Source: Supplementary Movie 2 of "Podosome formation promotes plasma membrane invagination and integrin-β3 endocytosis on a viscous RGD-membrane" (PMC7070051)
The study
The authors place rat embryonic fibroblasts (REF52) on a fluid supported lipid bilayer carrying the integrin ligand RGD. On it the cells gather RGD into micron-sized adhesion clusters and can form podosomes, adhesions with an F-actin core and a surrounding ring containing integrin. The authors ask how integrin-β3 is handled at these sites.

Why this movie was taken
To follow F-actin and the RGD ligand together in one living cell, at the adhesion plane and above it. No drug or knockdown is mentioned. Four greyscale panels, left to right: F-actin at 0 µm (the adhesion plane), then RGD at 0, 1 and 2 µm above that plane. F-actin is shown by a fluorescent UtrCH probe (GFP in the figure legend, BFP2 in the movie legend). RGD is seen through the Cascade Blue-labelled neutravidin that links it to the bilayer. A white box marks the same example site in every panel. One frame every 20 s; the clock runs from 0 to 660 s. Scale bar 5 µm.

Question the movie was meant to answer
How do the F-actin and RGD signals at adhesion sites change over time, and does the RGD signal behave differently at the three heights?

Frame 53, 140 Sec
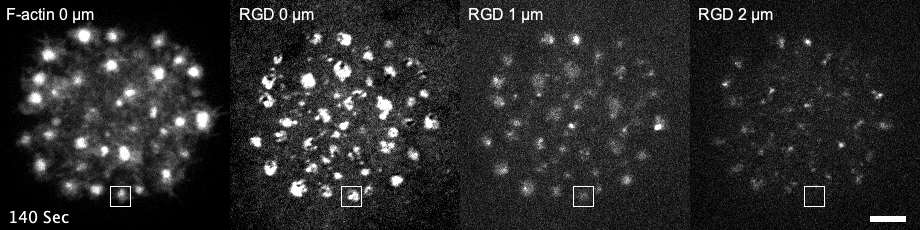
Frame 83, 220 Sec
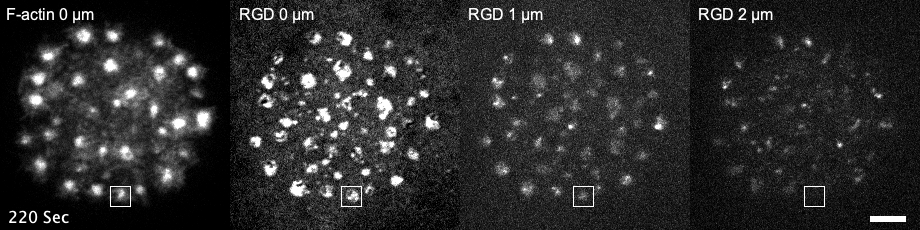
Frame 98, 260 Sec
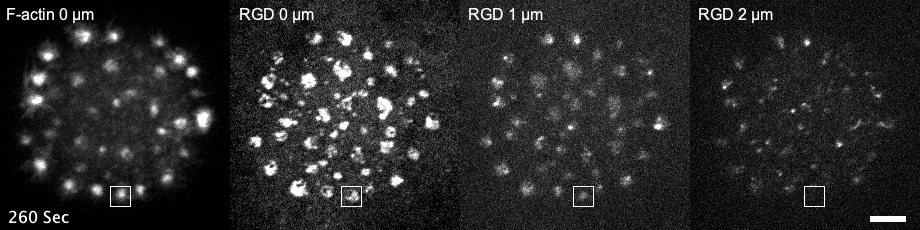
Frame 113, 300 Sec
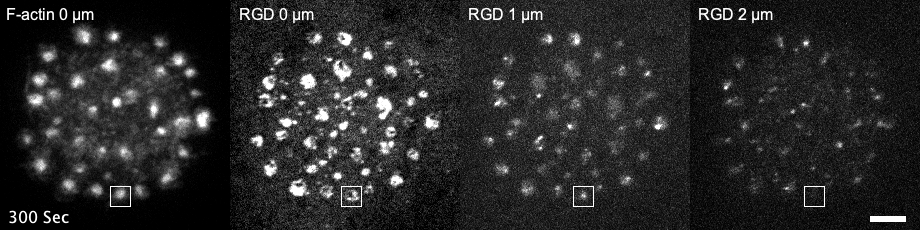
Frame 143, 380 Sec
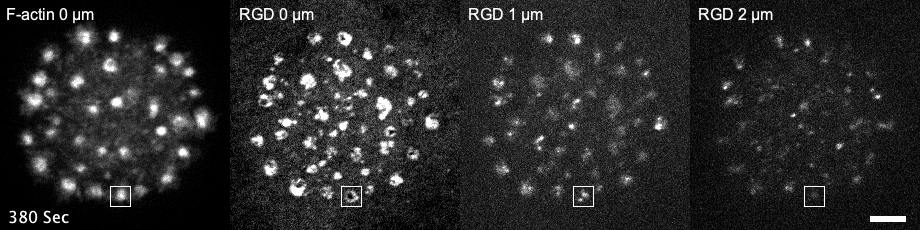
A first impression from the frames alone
Abrupt shared loss of central F-actin in one 20 s interval, then partial recovery. Seen: central cores and meshwork are bright at 220-240 s, drop together at 260 s (about 40% for cores by the earlier note) and refill unevenly over the next 80 s. RGD in the same plane stays sharp and peripheral cores barely dim. Elsewhere in the movie, turnover is site by site. Inference: a cell-scale signal (calcium, RhoA/contractility, or depletion of a nucleator) may reset central podosomes. Brief calcium-driven cortical actin loss is known in other cells, but no calcium is measured here. One event in one cell, and an actin-channel artefact remains possible.

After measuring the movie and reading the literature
Central adhesion actin drops at once, then refills
Once, in one fibroblast, the actin signal at all 19 central adhesion sites measured and in the meshwork between them fell within 20 seconds (by about a third overall) and then partly returned, while the amount of adhesion ligand at those sites did not measurably change.

Podosomes normally come and go one by one, and the source paper treats them so. Once, in this one cell, all the central ones measured lost actin signal together. The cause is untested: there is no calcium or contractility reporter, no actin z-stack, and nothing faster than 20 s.

Between 240 and 260 s the interior actin signal falls by a third. All 19 central cores drop, 16 by more than a fifth, and 17 reach their minimum at that time point; in any other step at most one core falls that far. Mesh away from cores falls to 0.70 and core signal above its surroundings to about half. Refilling starts by 280 s, differs by sector and is partial: 9 or 10 of 19 cores regain 90% by 340 s, depending on the measure.

The first reader's 'spared' rim is partly display saturation. Of 12 unsaturated rim cores, 11 fall, to a median 0.78. Whether the rim follows the centre is less clear. By area the rim minimum is later in 7 of 8 sectors, but 5 of 12 unsaturated rim cores are lowest at 260 s, and the footprint shrinks about 4%, which can mimic late rim dimming.

One measurement goes against a purely biological reading. RGD sharpness dips 6.7% in the same step, its largest fall, so a slight focus disturbance may have coincided. It seems too small to explain the event: the matching blur would cost actin cores about 1%, a similar RGD dip at 380 s has no actin fall, and RGD amount at these sites is flat. Lateral blur is only a proxy for an axial slip, so an actin-only lift out of plane stays open. I put a real F-actin loss at about 75%.

Nothing like it appears in six other cells in five movies, although bleach correction may hide whole-frame falls there. The paper does not mention it in the passages read. Its figure of this cell follows one rim site, and its pooled traces are aligned to each podosome's own peak.

The nearest known behaviour is the calcium-mediated actin reset, in which cortical actin is lost within seconds and returns within minutes. Calcium here is inference. Podosome waves are also known, but are periodic and couple neighbours. What is left as new is narrow: one cell in which core actin fell across the centre while the ligand beneath kept its amount. An actin z-stack, a calcium reporter and 1-2 s sampling would decide it.

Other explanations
1. Contraction or RhoA pulse acting on the ventral cortex (about 20%). For: lasting 4% footprint loss. Against: shift <=0.15 px and no change in RGD amount. No myosin marker.
2. Focus slip or actin lifting out of plane (about 15%, raised from 10%). For: RGD sharpness drops 6.7% in the same step; only one actin height is shown. Against: equivalent blur costs actin about 1%; a 5.2% RGD sharpness fall elsewhere has no actin fall; RGD amount is steady; recovery differs by sector. Lateral blur is only a proxy for an axial shift.
3. Actin-channel illumination, bleaching or scaling artefact (about 10%). For: RGD amount does not fall with actin. Against: graded by depth, sector-specific recovery, 7 of 8 sectors with a later rim minimum. The rim delay is weaker evidence than I first wrote: 5 of 12 unsaturated rim cores show no delay.
4. Monomer or nucleator depletion, or podosome diffusion waves (about 12%). For: collective podosome waves exist. Against: published ones couple neighbours over minutes; here 17 of 19 central cores reach their minimum at one time point.
5. Stress from repeated violet imaging as the trigger: compatible with any biological reading, not testable here.
These overlap in part and are not meant to sum to 100%.

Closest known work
Nearest, opened: PMC5140269, calcium-mediated actin reset. Same: fast, reversible, cell-wide loss of cortical actin, imaged at the basal surface by TIRF, unequal across structures. Different: mostly stimulated cells, calcium and ER actin measured, Lifeact; a passage search for 'podosome' returned none. Left as new: the same kind of loss in podosome-like cores on a fluid ligand bilayer with ligand amount unchanged, in one cell.
Opened: PMC10202956, podosome oscillations coordinated as waves in dendritic cells. Same: collective core actin change. Different: periodic, local coupling, several-minute period.
Not opened, abstracts only: PMC6872576 (calcium, INF2, nuclear actin), PMC5599537 (STIM1 calcium entry and podosome rosettes); PMC3206032 (ventral adhesive F-actin waves); PMC4846324 (integrin-beta3 clusters on RGD membranes and endocytosis).

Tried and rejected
Repeated or spliced frames: 34 evenly spaced blocks. Drift: <=0.15 px. Pure lateral blur: cannot give the mesh and mean loss. Saturation: real, inflates the apparent sparing of the rim. Recurrence: none in this movie, 0 of 5 others. New edge spikes: none measured. Withdrawn from my first draft: that RGD sharpness was ordinary at 260 s (it fell 6.7%); that the rim delay alone excludes an optical cause (5 of 12 unsaturated rim cores lack it, and edge retraction confounds it); that most cores rebuild (9-10 of 19).

